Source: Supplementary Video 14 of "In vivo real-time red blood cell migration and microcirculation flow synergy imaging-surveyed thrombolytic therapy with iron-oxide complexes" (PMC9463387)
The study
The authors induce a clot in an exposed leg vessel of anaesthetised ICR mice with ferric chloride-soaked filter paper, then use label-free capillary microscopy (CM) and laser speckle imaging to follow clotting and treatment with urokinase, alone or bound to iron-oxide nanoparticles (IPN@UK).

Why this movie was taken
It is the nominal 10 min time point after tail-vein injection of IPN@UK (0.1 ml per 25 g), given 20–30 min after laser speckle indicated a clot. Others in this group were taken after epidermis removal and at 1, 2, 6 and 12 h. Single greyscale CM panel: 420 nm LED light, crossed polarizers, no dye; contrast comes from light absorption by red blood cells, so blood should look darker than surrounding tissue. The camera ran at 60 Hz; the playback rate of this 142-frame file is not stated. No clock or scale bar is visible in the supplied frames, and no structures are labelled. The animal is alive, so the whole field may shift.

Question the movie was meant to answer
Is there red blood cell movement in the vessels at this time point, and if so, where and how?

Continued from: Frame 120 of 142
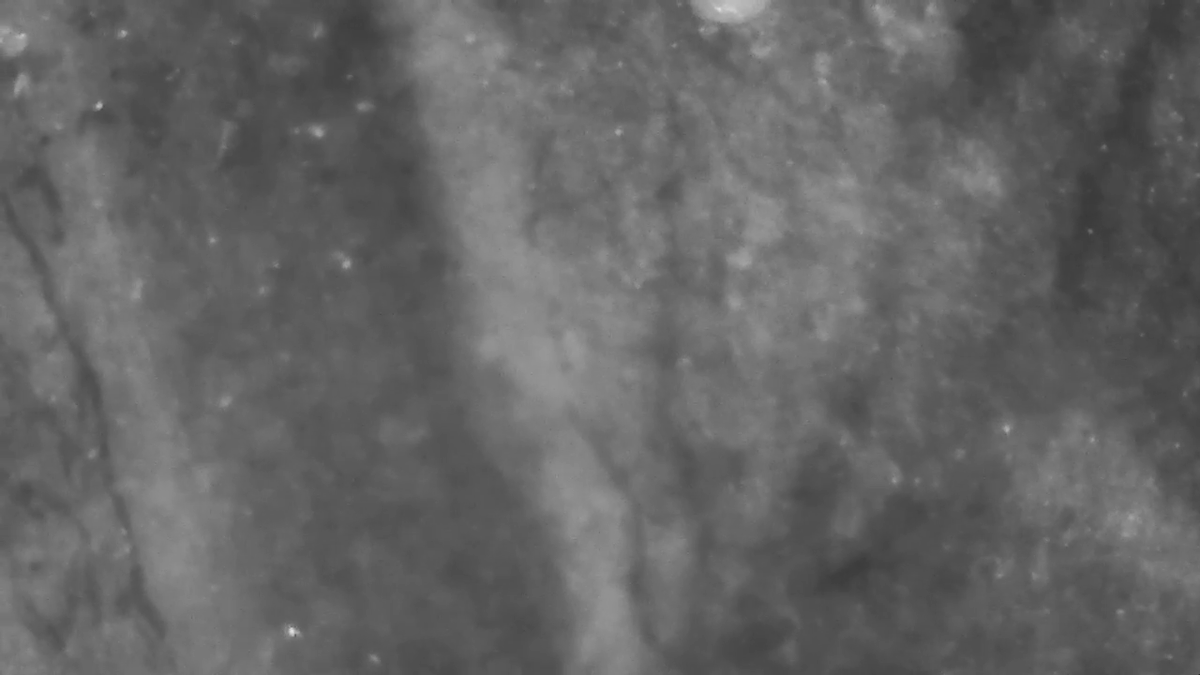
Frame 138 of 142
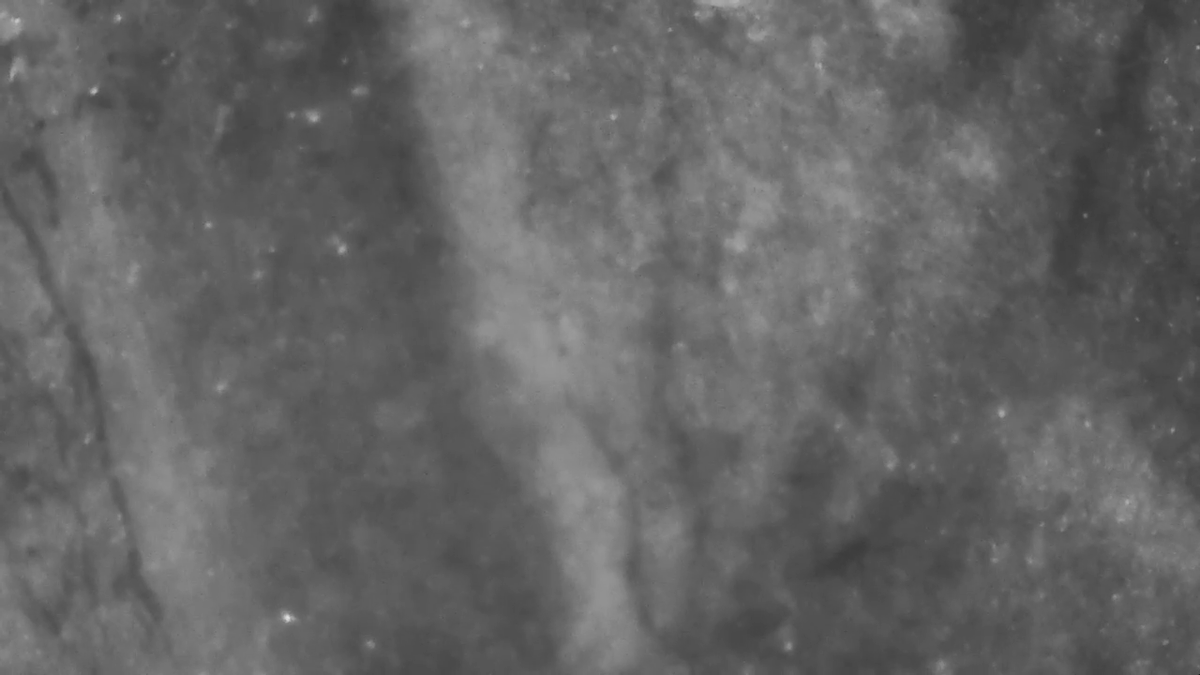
The leg makes one short slide, mostly along the pale bands, then stays almost still, and no red cell flow emerges from the calm. The scattered points, both bands and the rounded body, now mostly carried out of view, shift by nearly the same distance within a few frames. After that the tissue only wavers slightly. This replaces the crosswise creep seen just before, so it fits another small tug on tethered tissue, from a twitch or breath, though a stage disturbance remains possible.

This is the fairest test of flow in the movie: the thin vessel stays sharp through the rest, and once the tissue's own wavering is allowed for, its dark and pale stretches do not slip along the lumen at all. Its side network flickers no more than the tissue around it. Red cells are probably present but not visibly moving, unlike the trains of cells in this group's capillaries before clotting. Stalled blood is the simplest reading; a uniformly packed column would leave no pattern to follow, so it is not excluded. The fine line along the lower central band and the dark track's darkest patch also stay fixed relative to the tissue. The visible part of the bright segment shows no clear lysis.

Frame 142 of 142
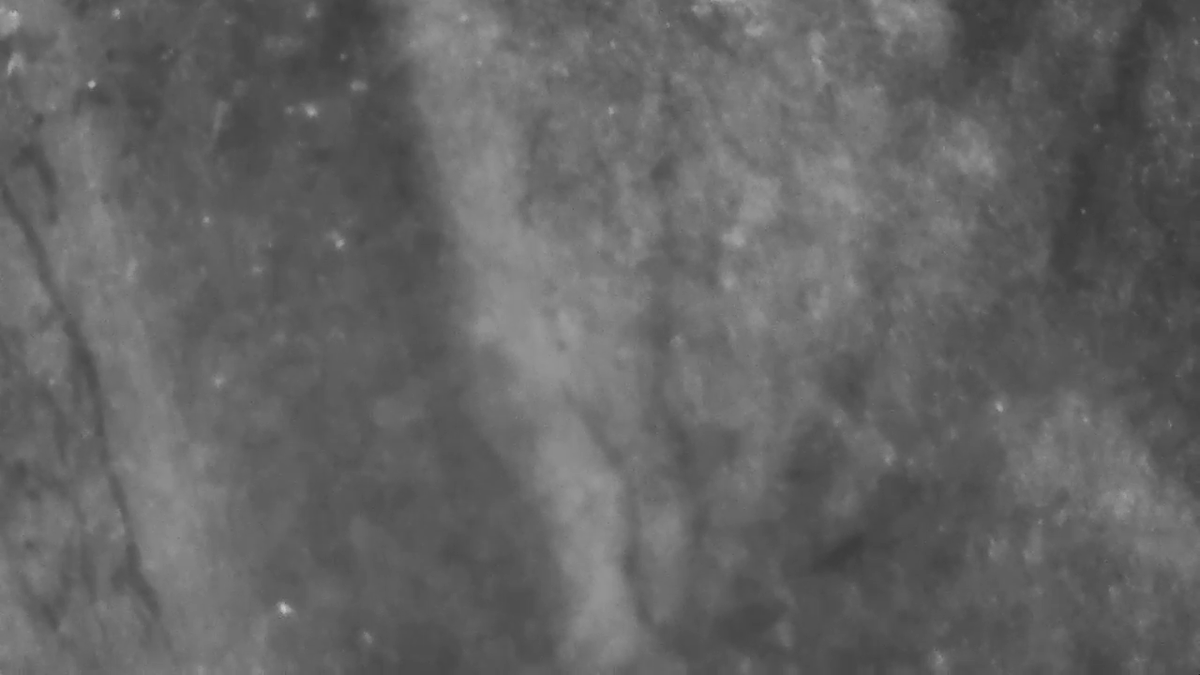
The leg stays almost still for three more frames, then makes a very small step in the last one, mostly along the pale bands. The scattered points, both bands and the thin vessel move together by nearly the same amount, so this is another slight tug on the limb or a stage disturbance, not red cell flow. Any slight softening of fine detail comes with that step and is not a change in the blood.

The thin vessel ends with its dark course, the loop around its tissue island and its side network intact, so it probably still holds red cells, but no gap or clump has visibly passed along it. Stalled red cells fit best, with uniformly packed flow not excluded, and nothing identifies this vessel as the clotted one. The bright segment keeps the outline that is in view. If the file plays at capture rate it spans only about two seconds. Work on resting rat muscle waited at least 10 s before calling a capillary non-flowing (PMC8087980), so a brief pause in flow is also possible, and fibrin lysis cannot be judged. The movie shows no restored flow here but does not prove treatment failure.

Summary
In living leg microcirculation, red cells normally stream through vessels, and their haemoglobin makes blood look dark at 420 nm. Ferric chloride injury promotes clotting that can stall them; urokinase generates plasmin, which cuts fibrin. What this movie mainly shows is a leg being tugged while no red cell movement can be detected. At 60 Hz playback it would last about 2.4 s, but the rate is not stated, so these times are provisional. The whole tissue moved in abrupt, irregular steps: early jerks up to frame 22 (0.4 s), partial recoil, a stop-and-go oblique lurch around frames 54–63 (0.9–1.0 s), then a quiet stretch to about frame 82 (1.4 s). Slow creep and small steps followed, with longer rests near the end. The thin dark vessel beside the left pale band kept its course, loop and branches whenever they were in view, so it probably held red cells throughout. It faded only when smeared by movement. The lower end of the bright central segment left the field within the first few frames, so lysis there cannot be judged.

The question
No red cell movement is detectable in the vessels that can be resolved. Red cells probably lie in the thin branching vessel at the left and the fine network beside it, clearest in frames 1, 98–106 and 126–142. The large shifts, such as those around frames 18–22 and 54–63, carry vessels and surrounding tissue together and are not flow. The best tests are frames 98–106 and 126–141; in frames 64–87 much of the vessel is outside the field. In these two rests the vessel's darkness pattern does not slip along its lumen, and the network flickers only about 1.0–1.3 times as much as nearby tissue. In the same group's movie before clotting, capillaries in a pale band flicker about five times as much as their surroundings, and gaps and cell trains visibly travel. Stalled red cells are therefore the simplest reading. Uniformly packed columns could still move unseen: broader, continuous vessels in the pre-clot movie flickered only 1.6–2 times background. A pause longer than this clip is also possible. Neither the clotted vessel nor success or failure of IPN@UK can be identified from this field.

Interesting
The microvessels resolved here look static, and those in this group's 1 h movie do too, at 0.9–1.1 times background, whereas pre-clot capillaries flow visibly. I am fairly confident in the contrast but not in its cause: persistent clot upstream, a pause in feeding flow, or a different field or animal could each explain it. Following one marked vessel for at least 10 s at every time point, with labelled red cells and a plasma dye, would separate these.

The leg alternates abrupt jerks with rests and slow creep. Breathing, twitching or light anaesthesia could cause this, or the stage could be responsible. I am confident that the tissue moves as a unit, but not why. Recording ECG, respiration and muscle activity alongside a fixed stage marker would separate these causes.

The thin vessel has uneven darkness that stays fixed relative to its branches. This could reflect differences in depth or calibre, or local packing of stalled red cells. I have good confidence in the fixed pattern and low confidence in its cause. A plasma dye showing true lumen width would help.

The central band's bright, well-bounded segment moves with the tissue, beside a fine dark line that is easier to see late. It could be nerve or connective tissue with a small companion vessel, or a red-cell-poor lumen or clot. My confidence is low, and focus may explain the clearer line. Labelled fibrin and platelets, a plasma dye, or histology of the same site could distinguish these.

